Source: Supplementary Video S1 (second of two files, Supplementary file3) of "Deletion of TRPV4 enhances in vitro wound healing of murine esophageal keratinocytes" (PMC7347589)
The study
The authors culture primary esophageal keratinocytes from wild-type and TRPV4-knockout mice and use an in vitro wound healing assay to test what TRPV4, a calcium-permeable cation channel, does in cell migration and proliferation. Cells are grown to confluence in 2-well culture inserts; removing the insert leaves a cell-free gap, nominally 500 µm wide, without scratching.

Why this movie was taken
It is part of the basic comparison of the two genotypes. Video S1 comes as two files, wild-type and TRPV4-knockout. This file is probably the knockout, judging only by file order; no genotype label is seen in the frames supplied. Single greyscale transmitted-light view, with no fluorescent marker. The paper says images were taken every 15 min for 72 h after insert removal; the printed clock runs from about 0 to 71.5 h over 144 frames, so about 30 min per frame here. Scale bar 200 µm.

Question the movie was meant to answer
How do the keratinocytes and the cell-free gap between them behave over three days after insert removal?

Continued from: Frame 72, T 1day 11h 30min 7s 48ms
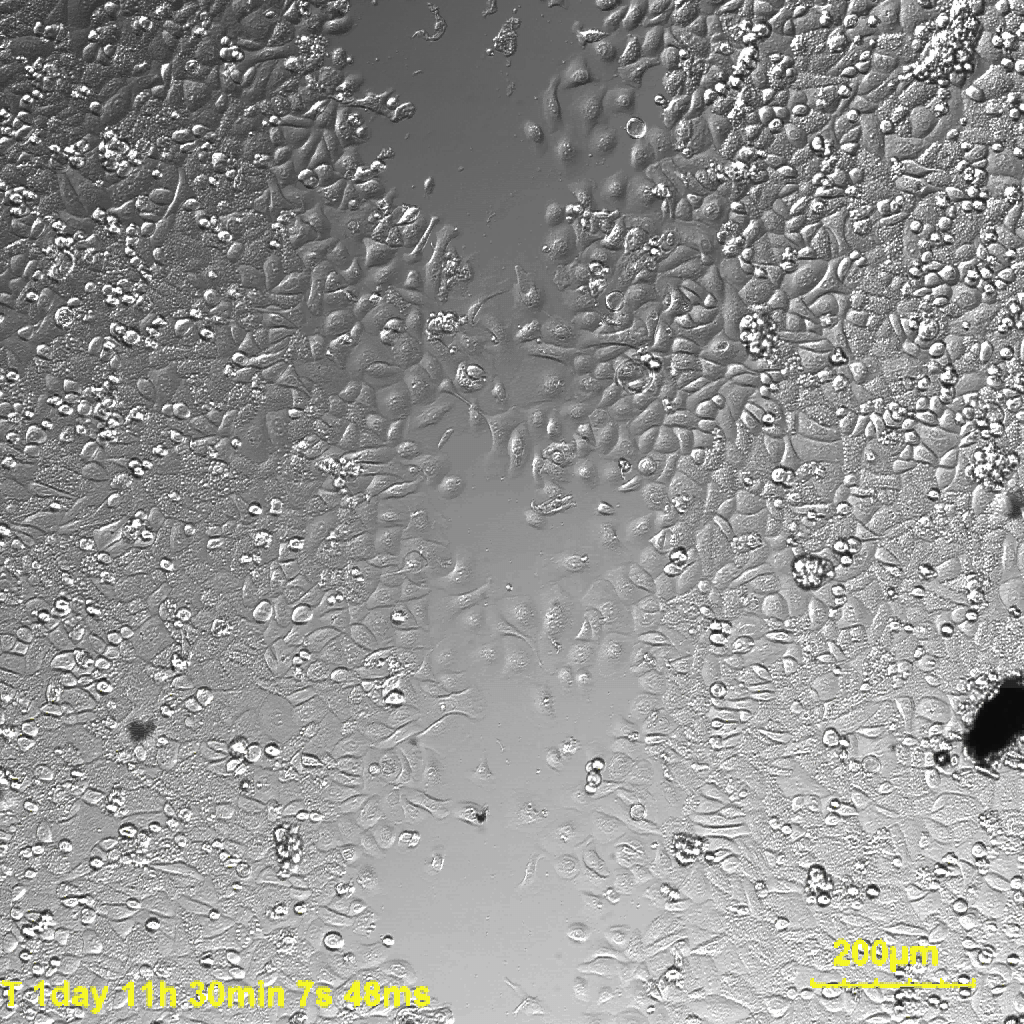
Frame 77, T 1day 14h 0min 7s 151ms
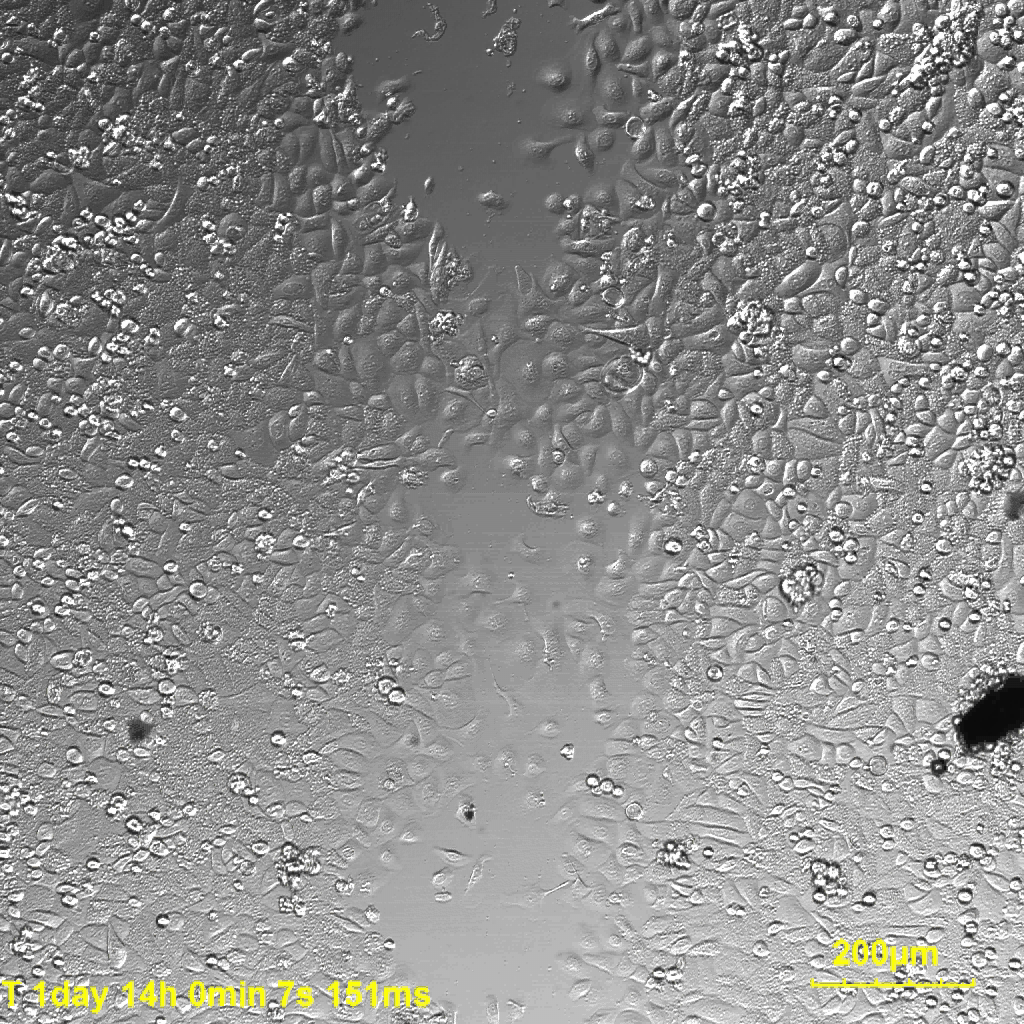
The keratinocytes now span the lower gap as a sparse second crossing, closing it by dispersal rather than by moving a continuous edge; roughly a fifth of the starting cell-free area is left. Flat individuals and short spindles stand at intervals from the left front to the right, with bare substrate between most of them, so they probably share few stable junctions. The upper bridge has become modestly denser. Cells are probably settling where the sheets meet rather than passing through, and division helps: a pair pinched apart at 35.5 h beside the bridge is two spread cells by 36 h, and another cell on the left side rounds up at 36 h and is split by 36.5 h. New junctions cannot be confirmed.

In the upper pocket, one cell leaves the loose right-hand group at about 36.5 h and crawls very roughly 50 µm into open space, again as an individual. The group behind it gains little ground and becomes more drawn out and separated. The lowest gap remains mostly open, with only a few isolated cells there.

Deep in the right sheet, one clump drifts along the gap and slightly toward it, mostly before about 37 h. Cells beneath it are probably still rearranging without a common direction.

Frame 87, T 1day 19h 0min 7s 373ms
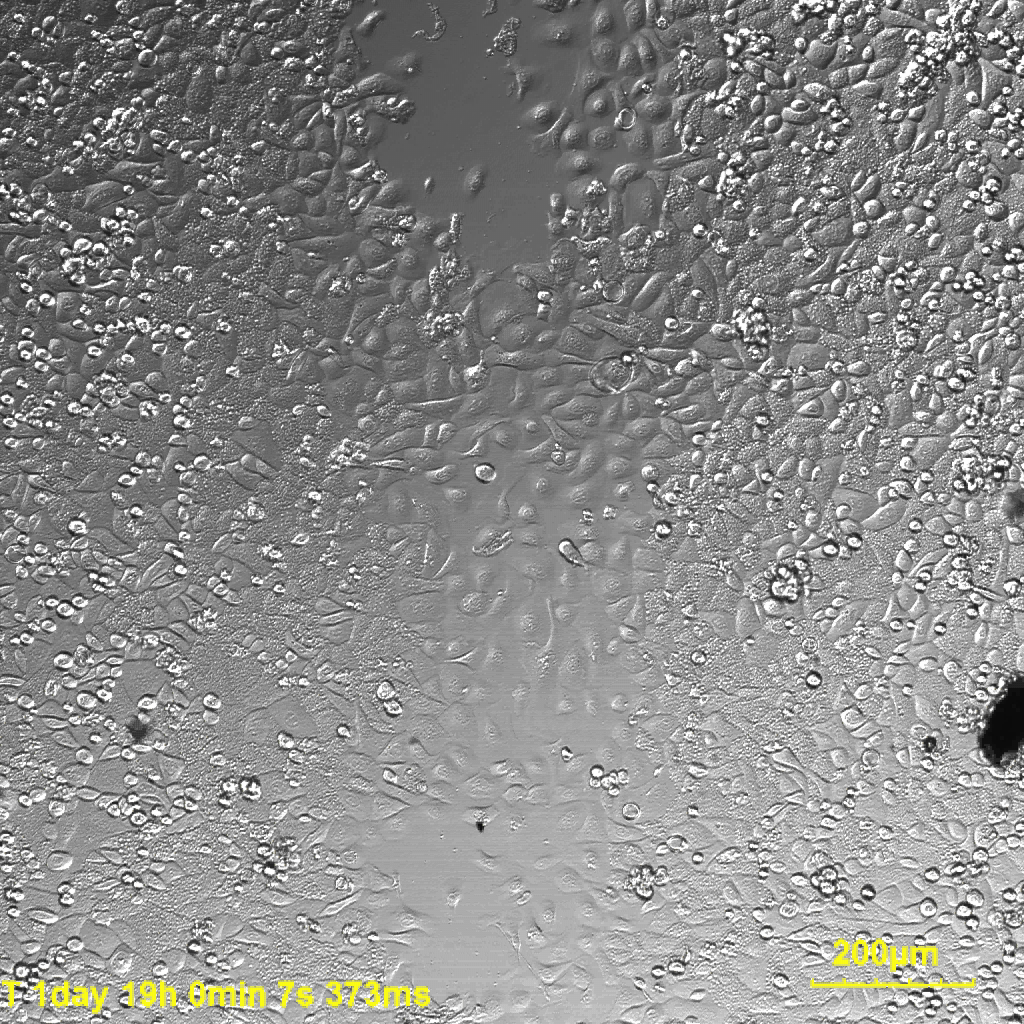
The keratinocytes are turning the upper bridge into a near-continuous layer and seeding the lower gap more densely, now by division as well as by crawling. Swollen or round cells appear at several places within the gap, and some can be followed to daughters. In the lower gap a flat cell swells at 40.5 h and is two cells facing each other across a straight new boundary at 41 h; both spread broadly afterwards. Others round up at 39.5 and 41.5 h and are close pairs half an hour later. Cells that have crossed onto open substrate are therefore still cycling, and each division there adds cover in place.

In the bridge, little bare substrate remains and several cells, clearest from about 41.5 h, lie stretched across the former gap. They are probably gripping neighbours from both sides, though junctions cannot be seen. The bridge also fills the narrow channel at the foot of the upper pocket, while upper right leaders gain about 30 µm, now with closer followers. The second crossing thickens with scattered flat cells, and right-hand cells spread into the lowest gap as individuals; the lowest left border still lags.

In the right sheet, large debris moves roughly 30 µm away from the gap while a nearby clump drifts slightly toward it, so interior motion remains uncoordinated.

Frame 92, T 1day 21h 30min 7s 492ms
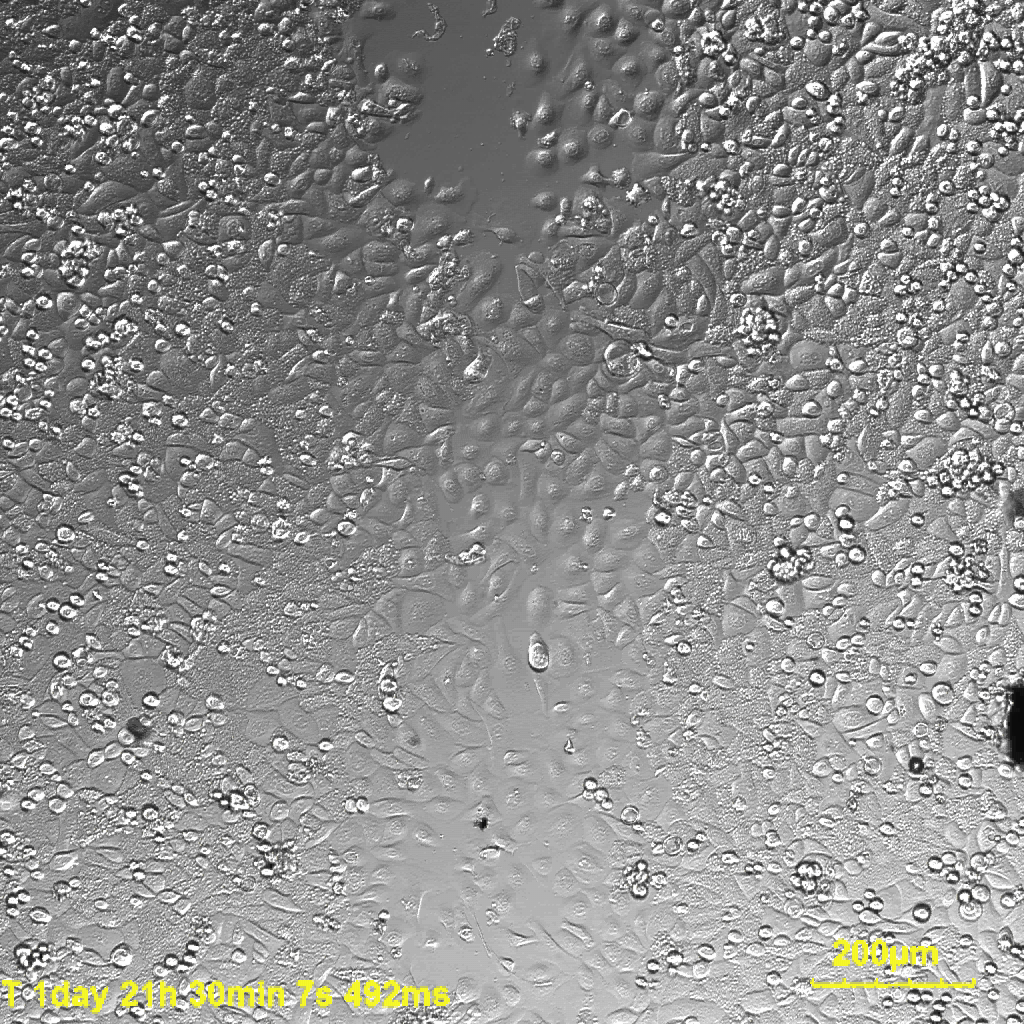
The keratinocytes are now thickening existing cover more than opening new paths: the bridge is a packed layer, its upper edge creeps into the pocket, and the right-hand group fills the pocket's lower right corner. The leaders higher on that side gain little. Below, the second crossing becomes denser, and cells spread further through the lowest gap, where the lagging left border also shows a few spindles. Only about 7% of the original cell-free area is left, although substrate still shows between many cells, so shared junctions there remain doubtful.

Division supplies part of this thickening. Just below the bridge, a cell that was round at 43 h is two joined hemispheres at 43.5 h and two spread cells by 44.5 h. Within the bridge, other cells round up at 44 and 45 h and give paired, at first granular, daughters half an hour later. In the lower gap, a long spindle rounds up in the last half hour, leaving a thin strand behind it, probably mitotic rounding with a retraction fibre; it has not yet divided.

In the right sheet, the large debris drifts steadily about 30 µm away from the gap while a nearby dark particle moves along and slightly toward it, again showing uncoordinated motion beneath.

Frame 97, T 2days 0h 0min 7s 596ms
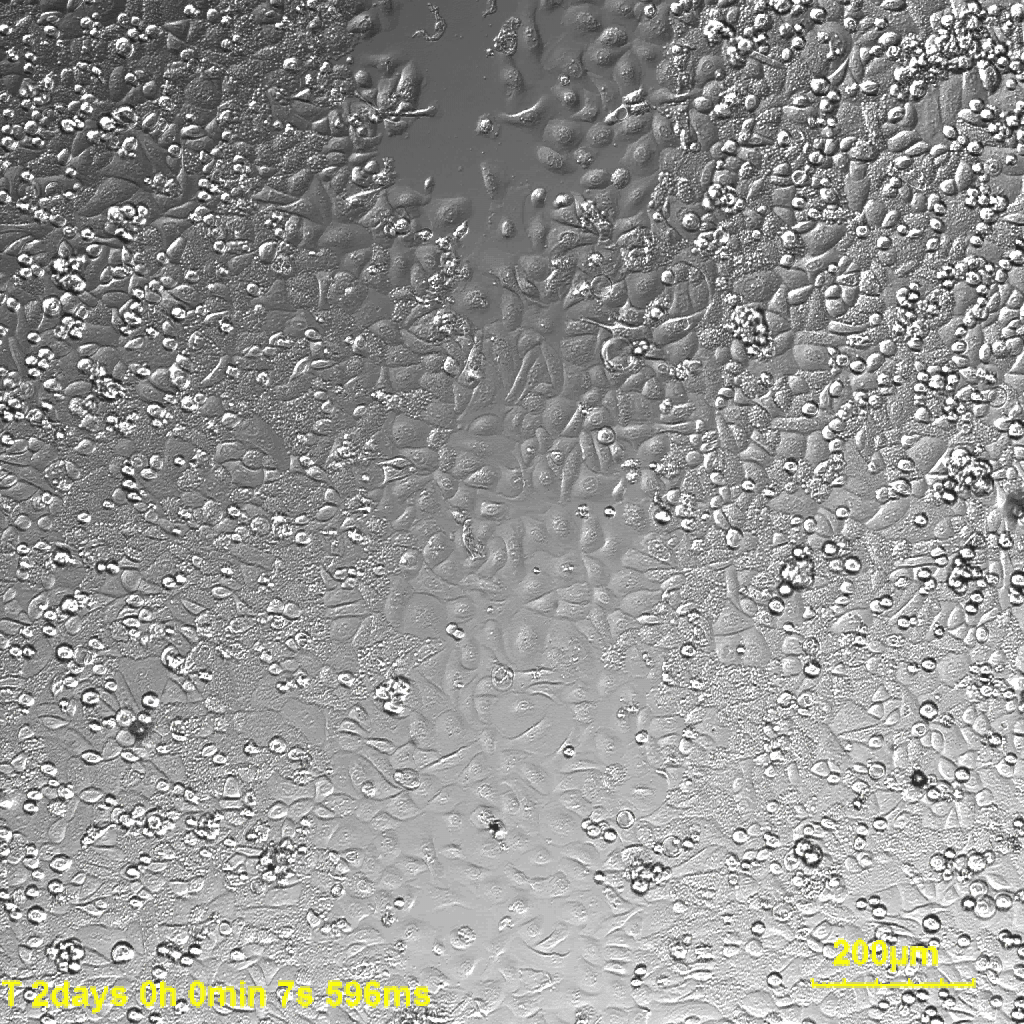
The keratinocytes are now pressing into the last large opening, the upper pocket, from three sides. Right-hand leaders move in by roughly 30–40 µm, some as separate spindles in the last hour; a left border cell stretches out a long process, and cells at the foot of the pocket step upward. These moves are again individual, so cohesion at this front is probably still weak.

In the upper bridge, several cells lengthen along the gap rather than across it, from about 47 h. They are probably realigning as crowding leaves no free edge ahead. Lower down, flat cells space out more evenly, and spindles reach from the lagging left border.

Cells in the covered gap keep dividing. The cell that had rounded up in the lower gap is replaced at 46 h by one broad flat cell and one smaller, still rounded body, both flat by 46.5 h, so this was probably a mitosis whose daughters spread at different speeds. Just beside it another cell is a pinched pair at 46 h and two flat cells by 46.5 h. On the left of the bridge, a round cell at 46.5 h is two round daughters at 47 h. In the right sheet, the large debris leaves the field away from the gap, so interior motion remains uncoordinated.

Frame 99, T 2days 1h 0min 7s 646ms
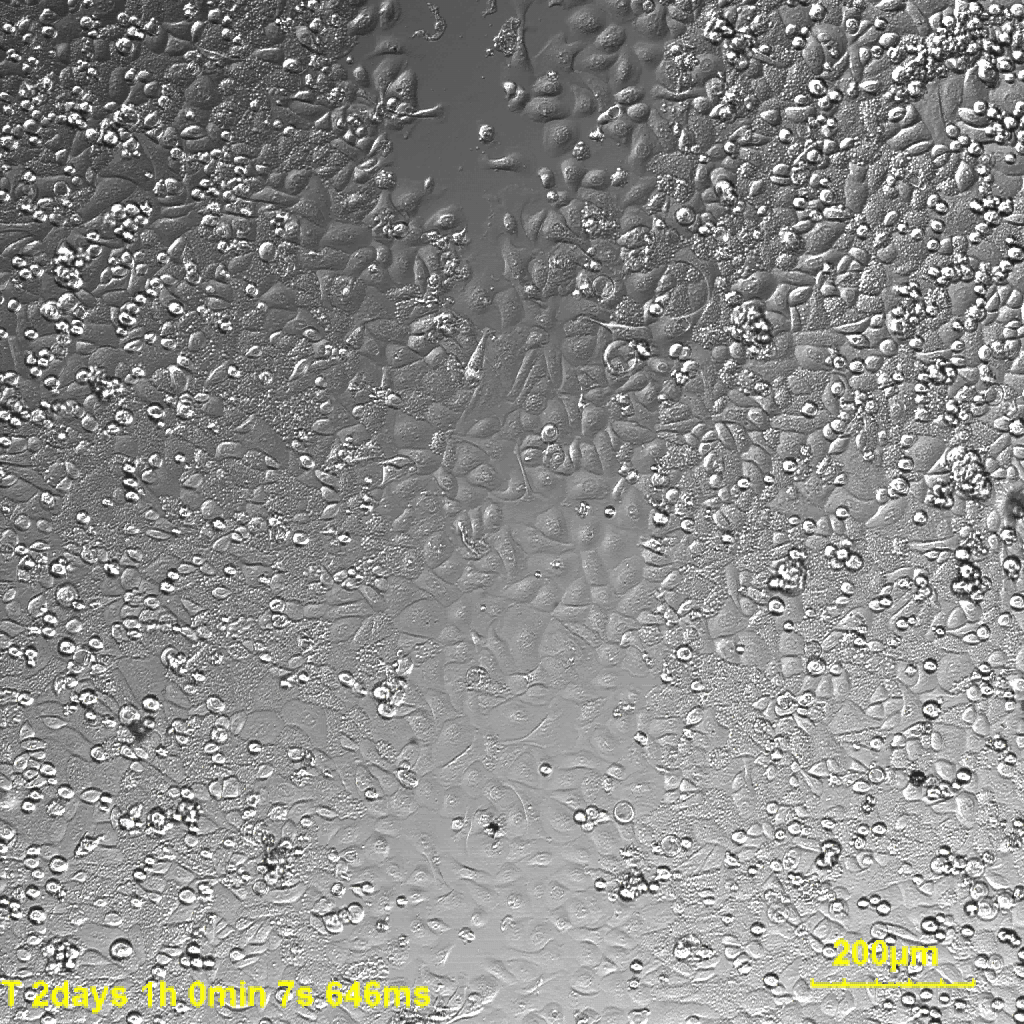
The keratinocytes mostly hold and rearrange the ground they have taken, and the upper pocket closes little further this hour. The left border cell keeps its long process anchored in the pocket without obvious gain. Leaders on the right shift among themselves, and one spindle seen at 48 h appears to shorten. Protrusions there probably still extend and retract without lasting traction. The bridge and lower gap stay covered, with no sustained advance.

Division continues inside the covered gap. In its lower part, a pair of small round daughters present at 48 h has loosened and begun to flatten by 48.5 h. At the lower end of the bridge, two round cells lie close together at 48.5 h, but they are not sisters. One was already round at 48 h and drifts past, roughly 35 µm per half hour, so it is probably loosely attached on top of the layer. The other was an elongated cell of the bridge that rounds up at 48.5 h; narrow cells occupy its place at 49 h, so it probably divided, though I cannot identify both daughters with certainty.

Deep in the right sheet, one clump drifts roughly 30 µm away from the gap while another barely moves, so interior motion remains uncoordinated.

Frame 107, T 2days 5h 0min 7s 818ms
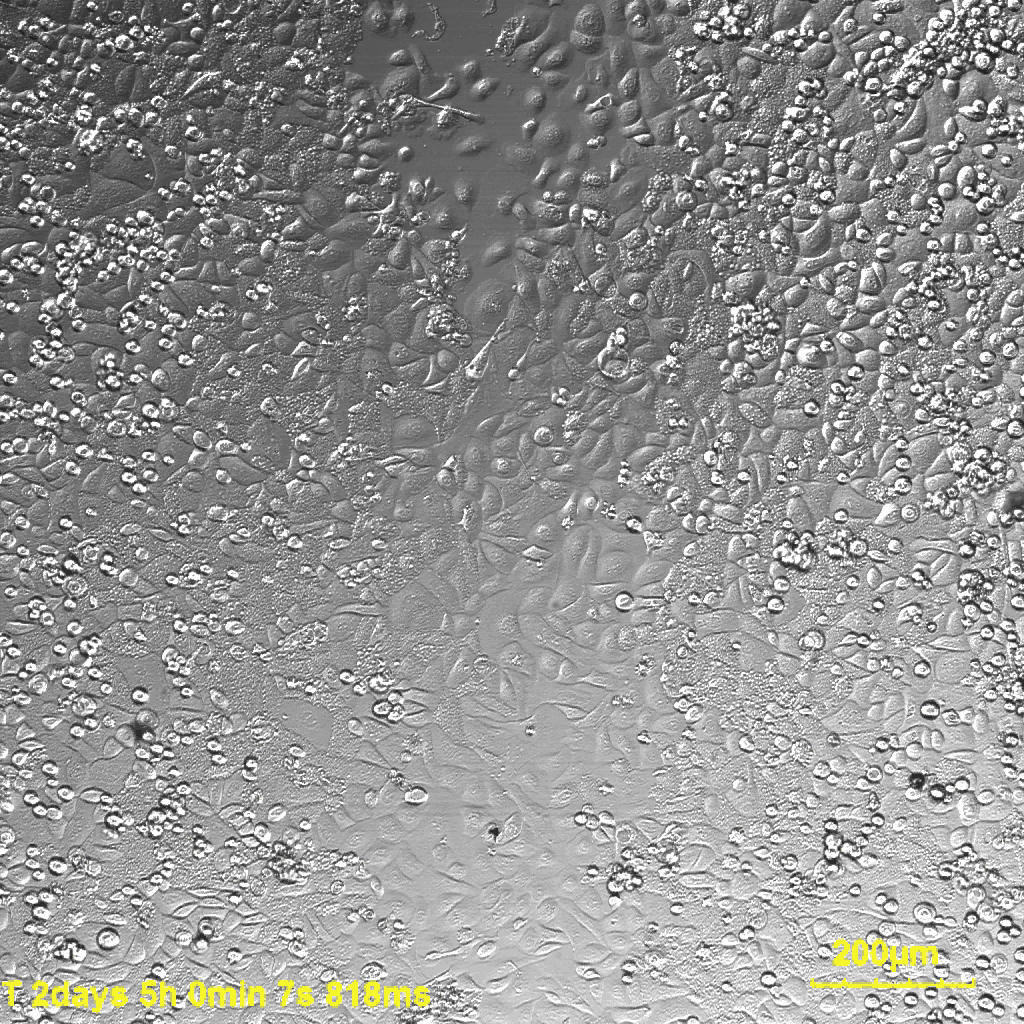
The keratinocytes are now closing the upper pocket from its left side too, again by releasing individuals rather than advancing a sheet. From about 51 h, and most clearly by 52.5 h, cells bunch at the left border. By 53 h several stand apart in the pocket, some with a rounded body and one with a long process, while right-hand leaders spread opposite them. At the closest points only about 50 µm of bare substrate remains. Crowding behind the left border may favour release, but weak junctions and new traction would look the same.

Cell number rises at the same front. One right-hand leader in the pocket rounds up at 49.5 h, is cleaved into two stacked halves at 50 h and spreads as two cells by 50.5 h; a cell at the lower end of the bridge divides over the same hour. In the bridge and lower gap, cells keep their ground, and many in the lower gap look more drawn out, so they are probably still remodelling adhesions.

Deep in the right sheet, one bright round cell sits in the same place at 49 and 53 h, far longer than the half hour or so of rounding seen in the dividing cells. Such persistent round cells are therefore more likely loosely attached or dying than dividing.

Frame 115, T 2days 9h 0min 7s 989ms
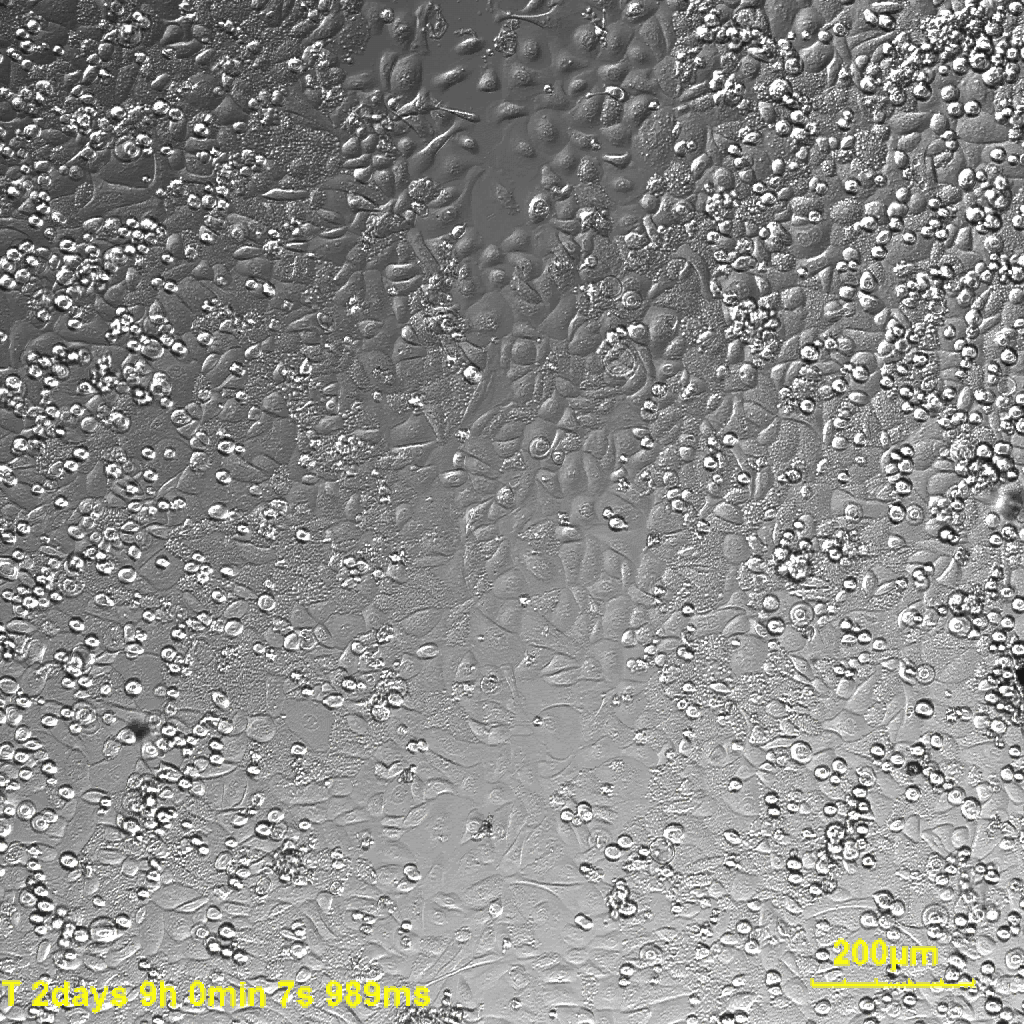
The keratinocytes are turning the upper pocket from a broad opening into a narrow, broken strip, by filling in more than by fresh advance. Cells released from the left border now stand closer together, many stretched or flattened, while right-hand individuals spread opposite them. At the closest points only a few tens of micrometres remain. The left cell's long process stays put, so it probably serves more as an anchor than as a leading edge that pulls its body forward. The bridge stays packed and the lower gap stays covered. There, one cell that was round and elongated at 53 h is two round daughters at 53.5 h, and another rounds up at 56 h and is two flat neighbours by 56.5 h, so the covered ground is still being populated by division.

Deep in the right sheet, a bright round cell persists almost in place from 53 to 57 h, again too long for ordinary mitosis. Beside it, two small neighbours switch between smooth and granular outlines over the same hours and look broken up at 57 h. This could be surface blebbing or death; because they had already turned granular and smooth again, death is not established. Round-cell clusters on the left sheet reshuffle without sustained drift toward the gap.

